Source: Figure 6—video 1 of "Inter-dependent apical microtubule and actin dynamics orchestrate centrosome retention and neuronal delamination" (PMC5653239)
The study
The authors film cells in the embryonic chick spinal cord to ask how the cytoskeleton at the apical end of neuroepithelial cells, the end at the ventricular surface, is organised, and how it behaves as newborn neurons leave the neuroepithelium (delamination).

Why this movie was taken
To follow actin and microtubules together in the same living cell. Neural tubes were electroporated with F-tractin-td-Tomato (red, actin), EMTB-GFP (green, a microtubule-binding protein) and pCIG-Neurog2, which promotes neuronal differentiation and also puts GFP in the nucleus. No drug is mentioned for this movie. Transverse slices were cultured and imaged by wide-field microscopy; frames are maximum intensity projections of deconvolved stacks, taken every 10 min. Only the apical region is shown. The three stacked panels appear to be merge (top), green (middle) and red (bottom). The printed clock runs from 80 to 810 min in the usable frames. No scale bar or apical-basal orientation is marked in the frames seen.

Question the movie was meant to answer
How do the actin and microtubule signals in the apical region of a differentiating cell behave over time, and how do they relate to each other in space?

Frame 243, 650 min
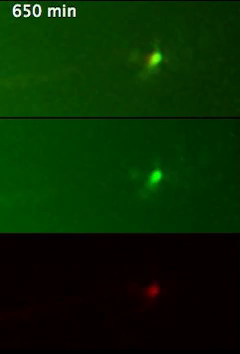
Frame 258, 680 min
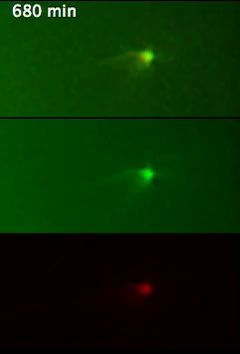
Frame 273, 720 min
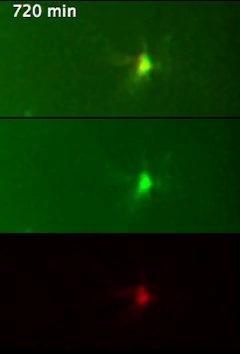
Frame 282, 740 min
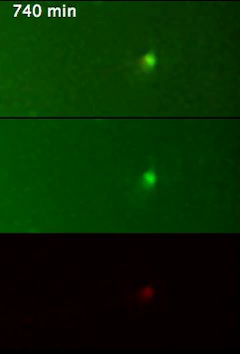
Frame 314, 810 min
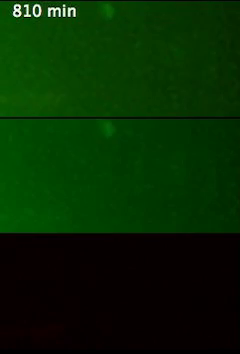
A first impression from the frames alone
Actin leaves the tip before microtubules, and before the tip moves. Seen: from 720 to 740 min F-tractin falls to a weak knob while EMTB remains clear. The notes record total EMTB unchanged at 730 min and EMTB lying further outside actin at 750-760 min, beyond the usual near-constant offset. The tip is retreating by 770 min. Inference: actin disassembly may be the releasing step, with microtubules briefly left at the outer end. This is a specific ordering within the proposed actin-microtubule interdependence. It is a single event, and wide-field focus and bleaching of the actin reporter are possible confounds.

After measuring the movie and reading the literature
Actin dims slightly earlier than microtubules, one cell
In one newborn chick neuron the actin signal at the cell's tip halved about 10 to 20 minutes before the microtubule signal did, but both were already fading, a similar imbalance had come and gone earlier without release, and the tip may already have been cut free.

A newborn spinal cord neuron detaches by pinching off its apical tip. The claim is that actin leaves the tip before microtubules, and before the tip moves, so actin disassembly may be the releasing step. The tests it most needs cannot be run: only one cell carries both labels, and that cell has no membrane marker to time the cut.

In this 1 of 1 cell an unequal fall is seen. Between 720 and 740 min F-tractin drops 62% and EMTB 40%; red/green goes from 0.68 to 0.43, the lowest of the movie, while the knob stays within a few pixels until 760 min. Actin reaches half at 737-750 min, microtubules at 752-759 min, depending on baseline, a lead of one or two frames.

The stronger wording fails. EMTB is not steady, and green is clipped at 720 and 730 min, so its fall is underestimated. From 740 to 760 min both decay in parallel. The extra outward shift of microtubules is equalled at three earlier times. Ratio drops at least as large occurred in 3 of 61 earlier 20-min windows, or 1 of 31 after 400 min; that one, at 630-650 min, partly recovered and the tip stayed nearly two hours more. Before the final fall the two signals change together, with no lag. Against my own reading, the final red fall is the largest since 400 min.

Movement is not a clock for release. In Figure 4C the shed particle is separate while EMTB is still bright on the withdrawing tip, and in Figure 6-video 7 the particle looks separate some 30 min before marked retreat. The fall here could therefore follow scission; that is inference. In the one F-tractin control the knob drifts basally as it fades, so it does not show actin loss before movement.

The paper shows this cell in Figure 6A, both labels present at 12h20 and faint at 12h50, and says both are rapidly depleted after abscission. Its averaged curves, 30 min apart and from separate cells, show F-tractin highest at abscission and EMTB peaking then or 30 min earlier, which lends no support to actin first. No order is stated in the passages read. The nearest paper opened on order concerns dividing HeLa cells, where actin regulators vanish at the microtubule cut.

Verdict: a modest actin lead in one cell, more simply read as joint loss of the condensation with a fluctuating ratio. Cause and mechanism are untested. Both labels plus membrane, at about 1 min, in many cells would settle it.

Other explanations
1. A true short lead of actin loss over microtubule loss. For: lowest ratio, mostly robust to aperture and gamma. Against: n=1, one or two frames, precedents without release, flat ratio afterwards, zero-lag coupling before, population curves without that order. About 0.2.
2. Focus or shape change only. For: the knob varies widely; 450-470 min shows both channels dipping (log red -0.69, green -0.52). Against: that dip was nearly proportional and 720-740 was not. As sole cause about 0.1, and it can coexist with the main explanation.
3. Bleaching of td-Tomato. Against: red was 21.5k at 720 min, like hours earlier, then fell 62% in 20 min. Below 0.03.
4. Display clipping or nonlinearity. Clipping contributes to 'EMTB unchanged at 730', but gamma 0.6-2.2 does not abolish the R/G fall. As sole cause about 0.05.
5. Channel misregistration for 'microtubules outside actin': a roughly constant 2.4 px offset, with equal excursions in 3 earlier time points. Likely for that sub-claim.

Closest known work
PMC5653239 (opened): same cell and movie; joint accumulation and joint loss after abscission, no ordering.
PMC10908825 (opened in passages), nearest on order: HeLa cytokinetic abscission; Cofilin-1 and Arp2/3 peak about 5 min before the microtubule cut and disappear at the cut at 5-min resolution. Same: actin clearance tied to microtubule severing. Differs: cytokinesis, cultured cells, and simultaneity rather than a 10-20 min lead. Left as new: only an unreplicated one-to-two-frame actin lead in one delaminating neuron.
PMC5331220 (abstract only): MICAL1 clears F-actin for ESCRT-III recruitment in cytokinesis.
PMC8995095 (opened in passages): lateral protrusions withdraw before delamination; may account for the spokes that vanish after 720 min (inference).
PMC7892903 (opened in passages), review, and PMC7252506 (opened in passages): no such order in the passages read.
PMC4066580 (Das and Storey 2014): could not be opened; an order reported there was not checked.

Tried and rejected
Spliced or repeated frames: only display holds. Panel misalignment: fixed offsets in all frames tested. Aperture and gamma: do not remove the R/G drop. Bleaching: too slow. A reversed order (EMTB before actin) from Fig 6B'': not borne out by D''. Fading in place in fig6-video5: my first reading, withdrawn; from 240 to 310 min the knob moves from (243,23) to (235,29) px while F-tractin falls from 3667 to 1449. A nearby green membrane blob drifts too, from x=257 to 253, and the gap widens from 14 to 18 px, so drift and retreat are mixed; that blob may belong to a neighbour. Order from controls: no opened movie has both labels. EMTB peaks at about 160 min and is gone by about 190 during slow movement in fig6-video3, persists on the withdrawn tip in fig4-video3, and fades gradually after about 220 min in fig6-video7. The fig4-video3 tracker lost the knob at the end and those values were not used.

